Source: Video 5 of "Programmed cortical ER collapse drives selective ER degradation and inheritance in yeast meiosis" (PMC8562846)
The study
The authors film living diploid Saccharomyces cerevisiae (SK1 strain) placed in sporulation medium, where a cell goes through two meiotic nuclear divisions and packages the products into spores. They ask what happens to the ER during this program. In yeast, part of the ER lies under the plasma membrane (cortical ER), held there by at least six tethering proteins: Ist2, Tcb1, Tcb2, Tcb3, Scs2 and Scs22.

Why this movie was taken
The tethers were imaged one at a time through meiosis; this movie shows Tcb1, an integral ER membrane protein. The cell is wild type, with Tcb1 tagged with GFP at its own gene (green) and the histone Htb1 tagged with mCherry (magenta), which marks chromatin and so shows the meiotic stage. Single panel, deconvolved wide-field epifluorescence, 30 °C, one frame every 10 min for 16 h; clock in hr:min. Scale bar 2 µm. The caption refers to one cell, but a neighbour may be in view.

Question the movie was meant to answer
Where in the cell is Tcb1 during meiosis and spore formation, and do its distribution or amount change over time?

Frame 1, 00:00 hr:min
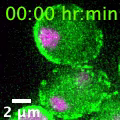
Tcb1 is a tricalbin, anchored in the ER membrane by a hairpin. In other work its C2 domains bind plasma membrane lipids and its SMP domain carries lipid between the two membranes, so Tcb1-GFP should report where cortical ER is docked. Sporulation tests this arrangement: the nucleus divides twice, new membranes enclose the four products, and the rest of the mother cell is left outside the spores. The movie asks whether Tcb1 stays at the cortex, moves or disappears, with Htb1-mCherry giving the stage.

The upper cell has not yet divided its nucleus, as its chromatin is one compact mass beside the cortex. Its ER is still tethered: Tcb1 forms a thick, nearly continuous band along the cortex next to the nucleus and breaks into patches on the far side, where the gaps probably lack docked ER. No distinct Tcb1 ring surrounds the chromatin, as expected for a protein largely excluded from the nuclear envelope. The weak interior signal may be out-of-focus cortex or autofluorescence.

The lower neighbour contains two separate chromatin masses, one dimmer and probably out of focus, so it may be further along, past meiosis I at least. Its cortical Tcb1 is more fragmented, but one frame cannot show whether that reflects its stage.

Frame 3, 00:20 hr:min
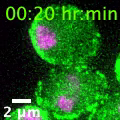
The upper cell has still not divided, but its nucleus is restless: the Htb1-marked chromatin goes from compact to drawn out toward the cell interior, then to a two-lobed mass lying along the cortex. Its outline changes within 10 min without separating, which would fit meiotic prophase I, when, in other work, actin cables outside the nucleus pull on telomeres through the nuclear envelope and deform it (PMC8656277). Frames 10 min apart are too sparse to confirm this, and nuclear rotation could contribute.

Tcb1 does not follow these changes. Its band beside the nucleus persists, so docking there appears stable, while the patches on the far side shift in position and brightness, from ER remodelling or a slight focus change.

In the lower cell, the two chromatin signals draw from about 3.4 to 2.0 µm apart, with a faint Htb1 strand curving between them at 00:10. The two products of anaphase I would do this if the spindle has disassembled and the nucleus they still share is relaxing, so my staging past meiosis I holds, although a tilted or lobed undivided nucleus is possible. Its Tcb1 remains cortical and patchy.

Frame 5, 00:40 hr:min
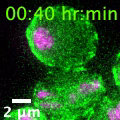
The lower cell goes through meiosis II in this interval. Two chromatin masses at 00:20 become four by 00:30, some elongated, and by 00:40 they lie farther apart, some close to the cortex. This is what anaphase II spindles pulling sister chromatids apart would produce, and it means that the two masses seen until 00:20 were probably the meiosis I products about to divide again.

Its ER changes too. Distinct cortical Tcb1 patches, still present at 00:30, are largely gone at 00:40, including the crescent near the lower chromatin, and a grainier signal fills the interior. The ER may be releasing from the plasma membrane with Tcb1 still in it, through loss of tethering or ER remodelling. The cell also shifts or changes shape, so a different optical slice could contribute.

The upper cell, still undivided, keeps its cortical band and far-side patches, so bleaching is an unlikely cause and a stage-linked change plausible.

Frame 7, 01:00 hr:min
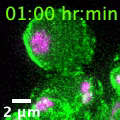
The lower cell appears to be leaving meiosis II. Its chromatin, partly drawn out at 00:40, is in compact masses by 00:50, and by 01:00 it lies as two closely placed pairs on opposite sides. This fits four sister nuclei re-forming after anaphase II, probably while prospore membranes grow around them, though nothing here labels those membranes.

Its Tcb1 is reorganizing rather than simply vanishing. The cytoplasm nearest the upper cell dims, while bright signal gathers in strands and an arc deeper in the cell, near one pair of nuclei. Tcb1-bearing ER may have come off the plasma membrane and collapsed inward, but the arc could belong to a crowded neighbour's cortex. A short cortical piece beside the other pair suggests release is incomplete.

The upper cell remains undivided, its chromatin broad and lobed. Its band beside the nucleus persists, looking thinner and sharper at 01:00, while far-side patches fade, perhaps with a small focus change. Tethering there has not been broadly lost.

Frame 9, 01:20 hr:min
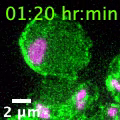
The upper cell remains undivided, and its nucleus is still being reshaped: the chromatin is rounded at 01:00, bulges toward the interior at 01:10 and lies elongated along the cortex by 01:20. These back-and-forth changes still fit prophase movement better than spindle elongation. Tcb1 keeps the adjacent ER docked throughout, as the cortical band persists with only a more ragged edge, while the far side remains patchy. Tethering is therefore holding even as the nucleus next to it changes shape.

In the lower cell, the ER seems to be settling around the meiotic products. The short cortical Tcb1 piece fades by 01:20, the cytoplasm facing the upper cell stays dim, and Tcb1 signal now flanks the better-seen pair of nuclei. Released ER may be gathering near the nuclei, or some may be docking inside forming spores; without a prospore membrane marker I cannot separate these. The deeper arc has become a diffuse patch, which slightly weakens the neighbour's-cortex explanation, although a focus change could do the same.

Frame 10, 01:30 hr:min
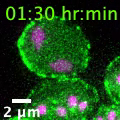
The upper cell has completed its first nuclear division: the single Htb1 mass at 01:20 is now two dimmer masses at well-separated sites near the cortex, as expected when anaphase I shares homologous chromosomes between two poles. Each mass tapers roughly toward the other, probably because trailing chromosome arms or a stretched nucleus are still being drawn in. Yeast keeps its nuclear envelope through this division, so the spindle is likely elongating inside a single nucleus, though separation fell between frames.

Tcb1-marked ER stays docked throughout. The cortical band persists where the nucleus used to lie, so it does not depend on the nucleus beside it, and patches remain on the far side. Meiosis I alone therefore does not trigger broad release.

The lower cell now shows four compact, rounded nuclei, with Tcb1 patches among them. Sparse Tcb1 spots also line its cortex facing the upper cell, so my earlier reading of near-complete loss there was too strong; some docked ER remains, or a focus shift had hidden it.

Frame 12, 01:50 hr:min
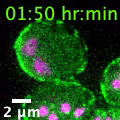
The upper cell seems to have left anaphase I and is between the two divisions. Its two chromatin masses, about 4 µm apart at 01:30, draw steadily closer to about 2.4 µm by 01:50 and lose their tapered shape for broader, looser ones. An elongating spindle would do the opposite, so it has probably disassembled, letting the nucleus relax. The masses may still share one envelope, though rotation out of the focal plane could exaggerate their approach.

Tcb1 keeps its cortical band as both masses settle beside it, and patches persist on the far side. Docking therefore outlasts meiosis I exit, placing any major release later.

In the lower cell, the four compact nuclei spread from pairs into more even spacing, perhaps within developing spores. Tcb1 patches among them dim, while a thin cortical line persists on the side facing the upper cell and along its flank. This residual docking argues against complete ER collapse; the interior dimming could be Tcb1 loss or a focus change.

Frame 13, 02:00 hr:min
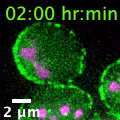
The upper cell is still between divisions, and its two chromatin masses now look like lobes of one nucleus. Their approach has nearly stopped, at about 2.2 µm apart, and a thin, faint Htb1 strand joins them. The strand could be chromatin or free histone in a narrow nucleoplasmic neck; either supports a shared envelope, as expected when yeast meiosis I divides the chromosomes without splitting the nucleus. A lagging chromosome arm is also possible. A faint Htb1 extension from the far end of one lobe suggests that the nucleus remains deformable, but there are no four masses yet, so anaphase II has not visibly begun.

Tcb1 keeps its thick cortical band beside this nucleus, with no matching Tcb1 rim around the lobes, so the docked ER is still distinct from the nuclear envelope.

In the lower cell, cortical Tcb1 is a clearer arc, including where it curves away from the upper cell, which further weakens my 00:40 reading of broad release. One nucleus dims, probably leaving focus, so the interior Tcb1 dimming cannot be read as loss.

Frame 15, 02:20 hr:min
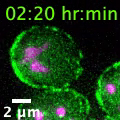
The upper cell is probably entering meiosis II. By 02:10 its two chromatin masses are more compact, with no clear Htb1 strand between them. By 02:20 each is drawn out, with tapered or faint extensions toward the interior and, from one mass, also toward the cortex. Two separate axes of stretching would fit two meiosis II spindles starting to pull sister chromatids apart. Four distinct masses are not yet visible, so continued nuclear deformation remains possible. The strand's loss neither proves nor rules out the shared envelope I inferred at 02:00, as it may have left focus.

Most docked ER remains in place: Tcb1 keeps its band beside the chromatin, with a small gap. On the far side, the continuous segment breaks into ragged patches, some apparently just inside the cortex. This could be early local detachment, but these patches have varied before.

The lower cell keeps a cortical Tcb1 arc, now with a short punctate strand inside it, suggesting some ER lies deeper or borders a forming spore.

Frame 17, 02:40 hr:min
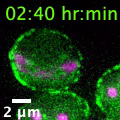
The upper cell enters anaphase II, and its chromatin stretches across most of the cell. By 02:30 its two Htb1 masses have become about four elongated ones: a bar at the cortical band, a blob deeper inside and two separate streaks reaching the opposite side, as expected if two spindles lying side by side separate sister chromatids. By 02:40 the chromatin is gathered mainly at two sites, about 5 µm apart and beside opposite cortices, with a faint streak between them. Side-by-side spindles would deliver two products to each side, so each site probably holds two nuclei that overlap.

The lower cell went through the same steps two hours earlier, from two masses to four elongated ones and then two pairs on opposite sides, which supports 01:30 as meiosis I. A single nucleus stretching in its first division could still look similar at 02:40; four persistent compact nuclei would settle this.

Tcb1 docking survives this large rearrangement. The band has narrow gaps near the chromatin, and patches remain on the far side, so local remodelling is possible but there is no broad release. The lower cell keeps its cortical arc, while its punctate inner strand is no longer distinct and so is weak evidence for a spore border.

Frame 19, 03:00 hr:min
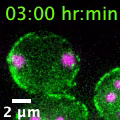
The upper cell now looks to be finishing anaphase II. Its two chromatin clusters hold about 5 µm apart, but the faint Htb1 streak between them bows toward the cortex as a thin, broken arc at 02:50 and is gone by 03:00, when both clusters are round, compact and brighter. This fits trailing chromosome arms being drawn in, and the necks of stretched nuclear lobes emptying or narrowing, as the two spindles finish. Only two clusters can be told apart, so each probably contains two nuclei lying together; a late meiosis I would look much the same here, and the clusters still have to resolve into pairs.

Tcb1 still marks docked ER: the thick band persists, and a thinner, spotty line follows the cortex beyond the opposite cluster, so chromosome separation did not release it broadly. This matters because, in a companion movie of an ER-lumen marker, much of the cortical ER collapses toward the cell centre around anaphase II; Tcb1 may mark a part that stays behind. The weak interior signal also clears from one side of the cell, probably where the vacuole lies.

A neighbour shifting into view has at least two compact nuclei, perhaps post-meiotic, and keeps a cortical Tcb1 arc. The lower cell also retains cortical stretches.

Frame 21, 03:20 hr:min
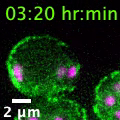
The products of meiosis II in the upper cell begin to come apart as separate nuclei. The chromatin cluster far from the cortical band, round at 03:00, becomes two-lobed by 03:10 and two smaller masses about 1.1 µm apart by 03:20. The cluster beside the band lengthens along the cortex without a clear split. These shifts are small beside the 5 µm that separated the clusters at 02:40, so nuclei that arrived together on side-by-side spindles are more likely than a new round of anaphase. A short second division starting only now remains possible, but it would leave the four-part stretching at 02:30 unexplained.

Docking is being remodelled unevenly. Tcb1 keeps its thick band and the arc running from it, but the thin line on the opposite flank is largely lost, and the cytoplasm facing the lower cell goes from grainy to coarse clumps. Some ER may be leaving the plasma membrane there after meiosis II, though nuclear displacement suggests a changed slice. Cortical lines in both neighbours also become more broken, so focus may contribute.

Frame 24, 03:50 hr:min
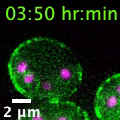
The upper cell now shows its four meiotic nuclei. Its band-side chromatin stays a long, two-lobed bar through 03:40, then resolves by 03:50 into two compact masses about 1.3 µm apart. With the pair opposite, now about 2.3 µm apart, that makes four rounded nuclei. They come apart slowly and over short distances while staying compact, which looks more like nuclei settling after anaphase II than spindles pulling, and it supports meiosis I at 01:30 and meiosis II from about 02:20 to 02:50. The nuclei also move inward from the cortex, perhaps as prospore membranes, unlabelled here, grow around them.

Tcb1-marked ER does not collapse after this division. The thick band thins into a more even line but persists after the chromatin leaves it, and docked segments reappear along the opposite flank, so my 03:20 suggestion of release there was probably wrong. The clumpy Tcb1 facing the lower cell clears as the irregular cell outline becomes a smooth oval, so a shape or focus change may explain both. Faint Tcb1 flecks near the nuclei could be a small internal ER pool. The neighbours keep cortical Tcb1.

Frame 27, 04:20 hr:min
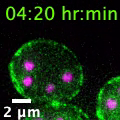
The upper cell has finished its divisions and is probably building spores. Its four nuclei stay compact and separate throughout, which meets the test I set at 02:40 and makes meiosis I at 01:30, followed by meiosis II about an hour later, the best reading. The pair nearest the Tcb1 band spreads from about 1.3 to 1.6–1.75 µm, while the other pair stays about 2.1–2.3 µm apart. Growing prospore membranes could be pushing neighbouring nuclei apart, though rotation is possible.

Tcb1 remains at the mother cell's cortex after both divisions. Its signal still follows most of the periphery, with a thin line beyond the opposite nuclei and a small gap in the band at 04:20 that is too brief to call release. Only shifting specks lie near the nuclei, with no Tcb1 outline around any of them, so most detectable Tcb1 probably lies outside the forming spores. Without a general ER marker, other ER could still have detached, leaving Tcb1-rich contacts behind. Both neighbours also retain cortical Tcb1.

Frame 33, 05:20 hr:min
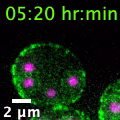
The upper cell has entered a slow phase, most likely prospore growth and closure, with no further chromosome movement. Its four nuclei stay compact. The pair far from the Tcb1 band drifts apart from about 2.1 to 2.6 µm over the hour, whereas the band-side pair widens briefly and returns to about 1.6 µm. That reversal weakens my 04:20 idea that the band-side spreading reflected membrane growth; the other pair's more sustained drift still fits expanding prospores, though rotation remains possible.

Tcb1 keeps marking docked ER at the mother cortex, long after both divisions. The band becomes more beaded but shows no clear overall loss, while the flank opposite it thins to sparse spots from about 04:50, perhaps through local undocking or a changed slice.

By 05:20 a faint, grainy haze surrounds the outermost nucleus of the spreading pair, while the cell's middle is darker, probably vacuole. The haze could be a little Tcb1 in ER inside a forming spore, or autofluorescence; it forms no convincing spore outline.

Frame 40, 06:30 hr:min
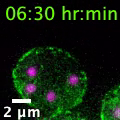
The upper cell is still in the slow spore-building phase, and its Tcb1-marked ER is becoming less tidy at the cortex without being broadly released. The four nuclei stay compact. The pair far from the Tcb1 band keeps drifting apart, from about 2.6 to 2.9 µm, which still fits expanding prospores or slow rotation; the band-side spacing only fluctuates (about 1.6 to 1.95 µm).

Tcb1 still follows most of the mother cortex, but the band beside the paired nuclei thins and, by 06:30, has clearer gaps with a grainier zone just inside it. The cytoplasm below the outermost nucleus also looks hazier. Some docked ER may be loosening, or growing spores may be squeezing the leftover cytoplasm against the plasma membrane; a focus change remains possible.

At 06:30 short Tcb1 lines curl inward from the cortex near nuclei on both sides, perhaps following spore edges, but a single frame cannot establish that. The large Tcb1-poor interior, probably vacuole, persists, so I see no sign of its breakdown yet.

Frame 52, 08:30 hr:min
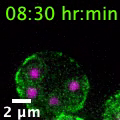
The upper cell is still maturing its spores, and its Tcb1-marked ER stays docked at the mother cortex. The four nuclei remain compact, but the pair farthest from the Tcb1 band closes from about 2.9 to 2.6–2.7 µm by 06:50 and then holds near there. My earlier reading of a steady drift driven by prospore growth is therefore weakened; slow rotation or settling fits as well.

Docking is uneven around the cell. Tcb1 keeps its crescent beside the band-side nuclei and a line beyond the opposite ones, while the cortex over the dark, probably vacuolar interior carries ever sparser spots. The large vacuole may be displacing ER there, or contacts may be slowly lost.

Faint Tcb1 now begins to outline compartments around the nuclei. From about 07:20 to 08:20 a weak rim lies about 0.8 µm from the centre of the upper band-side nucleus, on its vacuole-facing side, with less Tcb1 inside it, and by 08:30 it is an arc continuing from the cortical crescent. A rounded zone also surrounds the outermost nucleus, so the curl seen there at 06:30 was probably part of a lasting edge. These are probably spore borders, marked either by ER inside the spore or by mother-cell ER pressed against it. The vacuole has not visibly broken down, so mother-cell clearance has no sign yet.

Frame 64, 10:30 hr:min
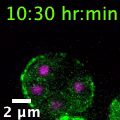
The upper cell is still maturing its spores, and the ER carrying Tcb1 remains docked at the mother cortex more than seven hours after meiosis II. Tcb1 holds its crescent beside the band-side nuclei, and the gap seen there at 08:30 has largely filled in; the cortex over the vacuole stays sparse. Docking is therefore being locally remodelled rather than progressively lost.

The four nuclei remain compact and are slowly repositioning. The upper band-side nucleus moves roughly 0.4 µm inward from the crescent, and the opposite pair spreads from about 2.6 to 3.0 µm, perhaps as spores settle or the ascus rotates. Their Htb1 brightness fluctuates both ways, so this is probably focus.

Faint Tcb1 still forms a rim around the upper band-side nucleus, about 0.8–0.9 µm from its centre, and runs as a wedge between the two band-side nuclei, while the space next to the upper nucleus is often darker. This fits neighbouring spores with Tcb1 along their borders. Whether that Tcb1 lies in the spores or in mother cytoplasm squeezed between them cannot be told without a spore membrane marker. The dark interior persists, so vacuolar lysis has not visibly begun.

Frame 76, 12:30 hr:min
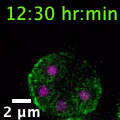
The upper cell is still in its late, slow phase, with its four nuclei compact, but the Tcb1-marked ER at its cortex starts to look less orderly at the end. Until 11:50 the crescent beside the band-side nuclei and the line beyond the opposite nucleus stay fairly crisp. By 12:10 to 12:30 both become dimmer and beaded, while the cytoplasm just inside grows grainier, including the often darker space between the upper band-side nucleus and the crescent. ER contacts may be loosening, leaving Tcb1 in internal ER, but a simultaneous change on both sides could also be a focus shift. The filling-in blurs the faint Tcb1 border around this nucleus without clearly removing it.

The pair opposite the band closes from about 3.0 to 2.6 µm as one nucleus slides along the cortex, so the spreading I reported at 10:30 was not sustained expansion; settling or rotation fits better. The dark, probably vacuolar interior persists, so mother-cell lysis still has no visible sign.

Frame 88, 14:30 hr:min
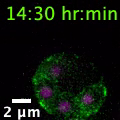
The cell is still in its late, slow phase, and the ER carrying Tcb1 remains docked at the mother cortex. The crescent beside the band-side nuclei is crisp again at 12:50 and 13:10, breaks up by 13:50, forms a nearly continuous line at 14:10 and is patchy at 14:30. Reversible changes like these fit small focus shifts or local remodelling, so my 12:30 suggestion of loosening contacts is weakened. The crescent's brightness, however, does not recover and stays about a quarter below its 10:30 level, so some Tcb1 loss or bleaching may underlie the flicker. Beyond the opposite nucleus, a short bright line persists throughout.

The four nuclei stay compact and change little in spacing. The upper band-side nucleus dims abruptly by 13:50 while the others do not, so it has probably tilted out of focus rather than lost histone.

Grainy Tcb1 still fills the cytoplasm around both nuclear pairs, and around the outermost nucleus it forms a rounded zone whose edge curves in from the cortex and faces the vacuole. A zone of this shape that lasts through the interval is most likely a spore, with Tcb1 either inside it or in mother ER pressed along its border. The dark interior persists, so vacuolar lysis is still not visible.

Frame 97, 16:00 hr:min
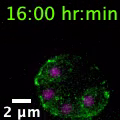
The movie ends with Tcb1-bearing ER still docked at the mother cortex, about 13 hours after meiosis II. The crescent beside the band-side nuclei sharpens again by 14:40 and lasts to 16:00, with a gap opening beside the lower of these nuclei, and the bright piece beyond the outermost nucleus also remains. Across the whole program Tcb1 stays mainly cortical, although its docking becomes uneven and its band ends at less than half its starting brightness. One plane, with possible bleaching, cannot show how much Tcb1 the cell has lost.

The four nuclei keep their arrangement. The upper band-side nucleus brightens as one of the opposite pair dims, then partly recovers, so the cell is probably tilting rather than losing histone.

Tcb1 outlines a rounded zone around the outermost nucleus, with a rim about 0.8 µm from its centre toward the vacuole, and grainy signal fills a similar zone around the upper nucleus. These are probably spores, but their membranes are unlabelled, so Tcb1 in them cannot be separated from mother ER pressed against them. The dark interior never visibly collapses, so mother-cell lysis is not seen.

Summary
Tcb1 helps hold ER against the plasma membrane, so its GFP signal marks docked ER while Htb1 stages the nucleus. In the main cell, the undivided nucleus lies beside a thick Tcb1 band at 00:00 and is repeatedly reshaped, probably by prophase movements. Meiosis I splits the chromatin into two masses at 01:30; these draw together again, from about 3.7 to 2.2 µm, within what is probably one shared nucleus. Anaphase II stretches four chromatin pieces across the cell from about 02:20 to 02:50. The products first lie in two clusters and resolve into four compact nuclei by 03:50. The lower neighbour shows the same order earlier, and companion movies of Tcb2 and Tcb3 show it too.

The Tcb1-bearing ER stays docked at the mother cortex through both divisions. It does not gather around the dividing chromatin, and the band persists after chromatin leaves it. During the long phase that follows, probably spore growth and maturation, the four nuclei only reposition. The band thins into a broken, dimmer crescent by 16:00, and the cortex over the dark, probably vacuolar interior becomes sparse. From about 07:20, faint Tcb1 rims appear around some nuclei, probably at spore borders. Spore membranes are unlabelled, so closure was inferred, not seen.

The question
Distribution: answered fairly clearly. Tcb1 is mainly at the mother cell's cortex before division (00:00), after meiosis I (01:30–02:00), after meiosis II (03:00–06:30) and at the end (16:00), with no broad collapse inward. In the companion movie of an ER-lumen marker, much of the cortical ER collapses toward the centre around anaphase II, so Tcb1 probably marks a part of the ER that stays tethered and is mostly left outside the spores. The late rims mean that entry of a little is not excluded.

Amount: answered only partly. The band falls to less than half its starting brightness, and because it is saturated early the true fall may be larger. The cortex on the opposite side drops by about half by 04:00, holds until about 12:00 and then drops again. Htb1 in the four nuclei also loses about half its brightness between 04:00 and 16:00, so bleaching or focus could contribute. No abrupt loss of the band accompanies either division.

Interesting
1. Tcb1 is unevenly distributed, with a dense crescent that outlasts the nucleus leaving it. The cortex may carry a stable docking domain, perhaps set by lipids or partner tethers. I am fairly sure of the asymmetry, less so of its cause. Imaging z-stacks with Ist2, Scs2 and a general ER marker, and bleaching the crescent to measure Tcb1 exchange, would test this.

2. Docked ER and the dark interior persist about 13 hours after meiosis II. In other work, vacuolar lysis destroys what is left outside the spores (PMC6711709). In the companion movies, cortical Tcb2 and Tcb3 disappear within about 9 hours of meiosis II and the mother cell then shrinks around its spores, a step this cell has not reached. It may be delayed, stressed by imaging or blocked. I am fairly confident of the persistence, less so of the explanation. A vacuole membrane marker, more cells and reduced illumination would distinguish these.

3. Faint Tcb1 rims surround some nuclei late. Spores may inherit or make some Tcb1, or the rims may be mother ER pressed against spores. In the companion Tcb3 movie similar rims remain after the mother contents are lost, so there at least they belong to spores. Confidence that these are spore borders is moderate; which side of the border Tcb1 lies on is unknown. A prospore membrane marker, untagged controls and photoconversion of old Tcb1 would help.

